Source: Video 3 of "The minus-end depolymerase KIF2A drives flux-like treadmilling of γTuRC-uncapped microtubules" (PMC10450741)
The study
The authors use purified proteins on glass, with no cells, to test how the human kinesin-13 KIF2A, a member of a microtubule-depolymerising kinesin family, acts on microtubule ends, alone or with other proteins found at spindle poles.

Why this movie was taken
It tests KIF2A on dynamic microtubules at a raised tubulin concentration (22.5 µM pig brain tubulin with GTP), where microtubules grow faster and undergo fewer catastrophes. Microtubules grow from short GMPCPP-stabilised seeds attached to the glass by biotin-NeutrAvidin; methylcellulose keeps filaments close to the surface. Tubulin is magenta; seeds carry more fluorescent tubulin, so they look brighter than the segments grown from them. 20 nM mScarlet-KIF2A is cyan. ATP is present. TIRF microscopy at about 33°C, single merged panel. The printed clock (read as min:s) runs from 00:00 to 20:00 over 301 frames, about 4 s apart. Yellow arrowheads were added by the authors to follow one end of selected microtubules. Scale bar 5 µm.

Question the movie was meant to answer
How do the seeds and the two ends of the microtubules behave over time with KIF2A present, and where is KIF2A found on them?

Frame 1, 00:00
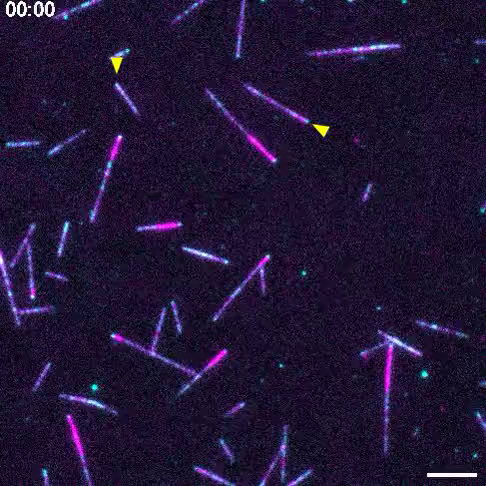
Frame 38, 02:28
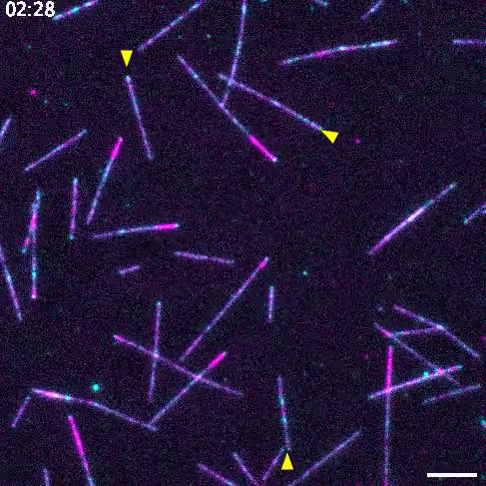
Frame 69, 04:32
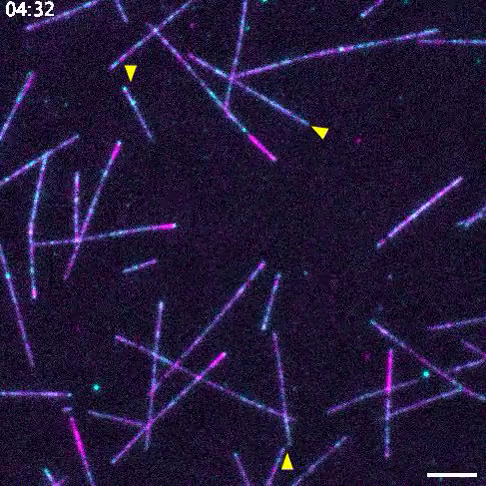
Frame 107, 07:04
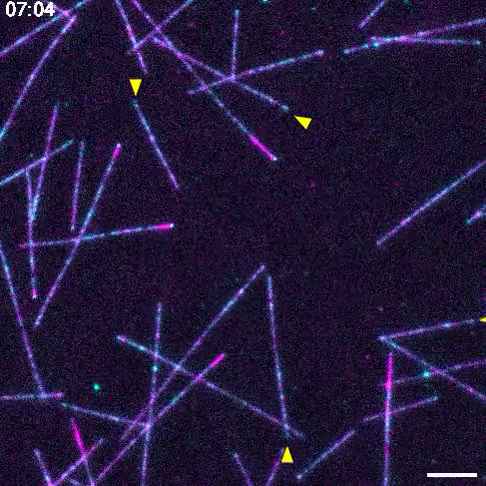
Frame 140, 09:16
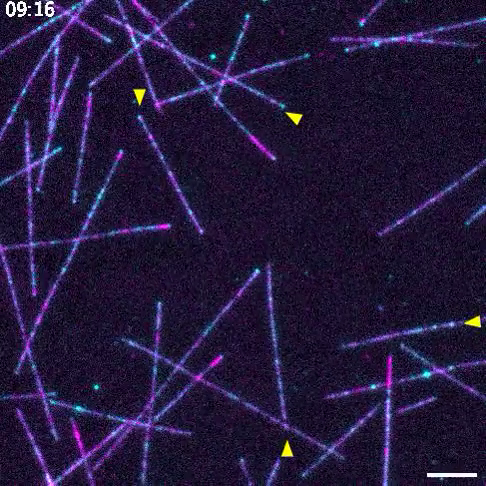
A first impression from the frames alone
One seedless microtubule replaces all its starting polymer yet persists and lengthens. It starts about 4 µm long and loses about 15 µm from the marked end, so none of the lattice present at 00:00 should remain. Plus-end growth still takes it to roughly 25 µm. A tubulin-rich patch inside the lattice stays nearly in place, is reached by the receding end at about 11:24-12:00, and is gone by 12:32, which supports subunit loss over sliding. The filament moves across the field by assembly and disassembly alone. This resembles the minus-end half of spindle flux, made here with only tubulin and a kinesin-13. Calling it flux-like is inference.

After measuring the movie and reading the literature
Microtubule fully renews itself while crawling by treadmilling
With only tubulin and the kinesin KIF2A present, one microtubule lost all the material it began with from one end while growing faster at the other, so it moved across the glass without sliding; this is the treadmilling the source paper itself reports in this movie.

What is missing comes first: no movie shows 22.5 µM tubulin without KIF2A, so these pixels show treadmilling but not its cause.

The upper-left arrowed microtubule begins as a seedless filament 4.3 µm long and ends about 25.6 µm long, while its marked end travels 14.5 µm. The first reader's description holds for this one microtubule.

Does it slide, or is it rebuilt? After about 03:20 the minus end creeps in at 10-11 nm/s and the plus end grows at 30-38 nm/s, apart from one catastrophe near frames 48-52. In a laboratory-frame kymograph the lattice speckles run vertically while the minus end passes them. Speckles move 0 to -3.3 nm/s; a copy sheared by 10 nm/s was recovered in three of four windows. Against a perfectly still filament, it reorients early, one early window gave 16.7 nm/s at low correlation, and it slides about 0.6 µm back and forth near frames 146-181. Two other arrowed microtubules show the same vertical speckles and receding minus ends; the fourth was unreadable.

The tubulin-rich patch makes the case stronger than the first reader knew. It was not there at the start: it appears at or just behind the plus end at frames 73-74 as growth resumes after a near-pause. It stays near its place until the minus end reaches it and is gone at frame 185. Everything present at 00:00 lay on its minus side, so all starting polymer had gone by about 12:15. Its one-frame loss could be release of a bright unit, so by itself it is not proof of subunit-by-subunit removal. The gap between patch and minus end closes at about 13 nm/s, like the paper's 20 nM mean (Fig. 3C).

Treadmilling is also visible in Videos 5 and 7 but not in Video 2 at lower tubulin. That KIF2A is the cause rests on the paper: without it, minus ends grow (Figs. 2B, 4I) or shrink about a hundred times faster after catastrophe (Fig. 3C).

None of this is new. The title calls it flux-like treadmilling; the Results describe seed loss, slow minus-end shrinkage, plus-end growth, travel across glass and rates like cellular flux; Fig. 3B shows such kymographs. Complete turnover of one named filament is an arithmetic consequence. The only unmentioned detail is the patch: one event, of low weight.

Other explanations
(1) Sliding or gliding as the main cause: under 2%. Speckles would move with the ends; they move 0 to -3.3 nm/s against +10 nm/s for the minus end, and a sheared copy was detected in 3 of 4 windows. Brief sliding of about 0.6 µm does occur.
(2) Identity swap at crossings: under 2%. The filament has no crossing until about frame 190, after the patch was consumed; the lab kymograph stays continuous later.
(3) Stage drift: under 1%. Fixed seeds and spots give near-vertical tracks in the same kymographs.
(4) Treadmilling intrinsic to tubulin without KIF2A: about 5%. Not testable in the movies; Figs. 2B, 3C and 4I argue against it.
(5) The patch is a short seed fragment or oligomer joined to the plus end: about 40%, against chance clustering of labelled tubulin or another particle. It arrives late in a near-pause and is lost in one frame. It still marks lattice position, but its abrupt loss is weaker evidence for subunit-by-subunit removal than the first reader took it to be.

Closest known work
PMC10450741 (source, opened): same movie, same effect, same interpretation including flux; left over is only the arithmetic that this one filament was wholly replaced. Arpağ et al. 2020 (MCAK with XMAP215, EB1, CLASP2) and Moriwaki & Goshima 2016 (Drosophila orthologues), not found in searches and not opened; known through the source's Discussion: multi-protein treadmilling in vitro. Goodwin & Vale 2010 and Rodionov & Borisy 1997, not opened, cited in a check: treadmilling in cells. PMC3260198 and PMC7423891, not opened, abstract openings only: GMPCPP islands and rescue or slowed shrinkage, relevant only to the patch.

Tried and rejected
A first curve fit gave no output; a lighter one replaced it. Automatic lengths after about frame 153 in a check are contaminated by a neighbouring microtubule and were not used. The automatic plus front in a check saturated at 227 px (top of its search range, at a fixed structure) and was discarded. Rates over frames 172-184 in a check span a slide. A lab-frame kymograph of the upper-right arrowed microtubule was unreadable, so its complete turnover is not claimed. A minus-end stall at the patch was considered and rejected as unproven. Red maxima near the arrow after frame 184 mix in another structure; the images of a check were used instead.

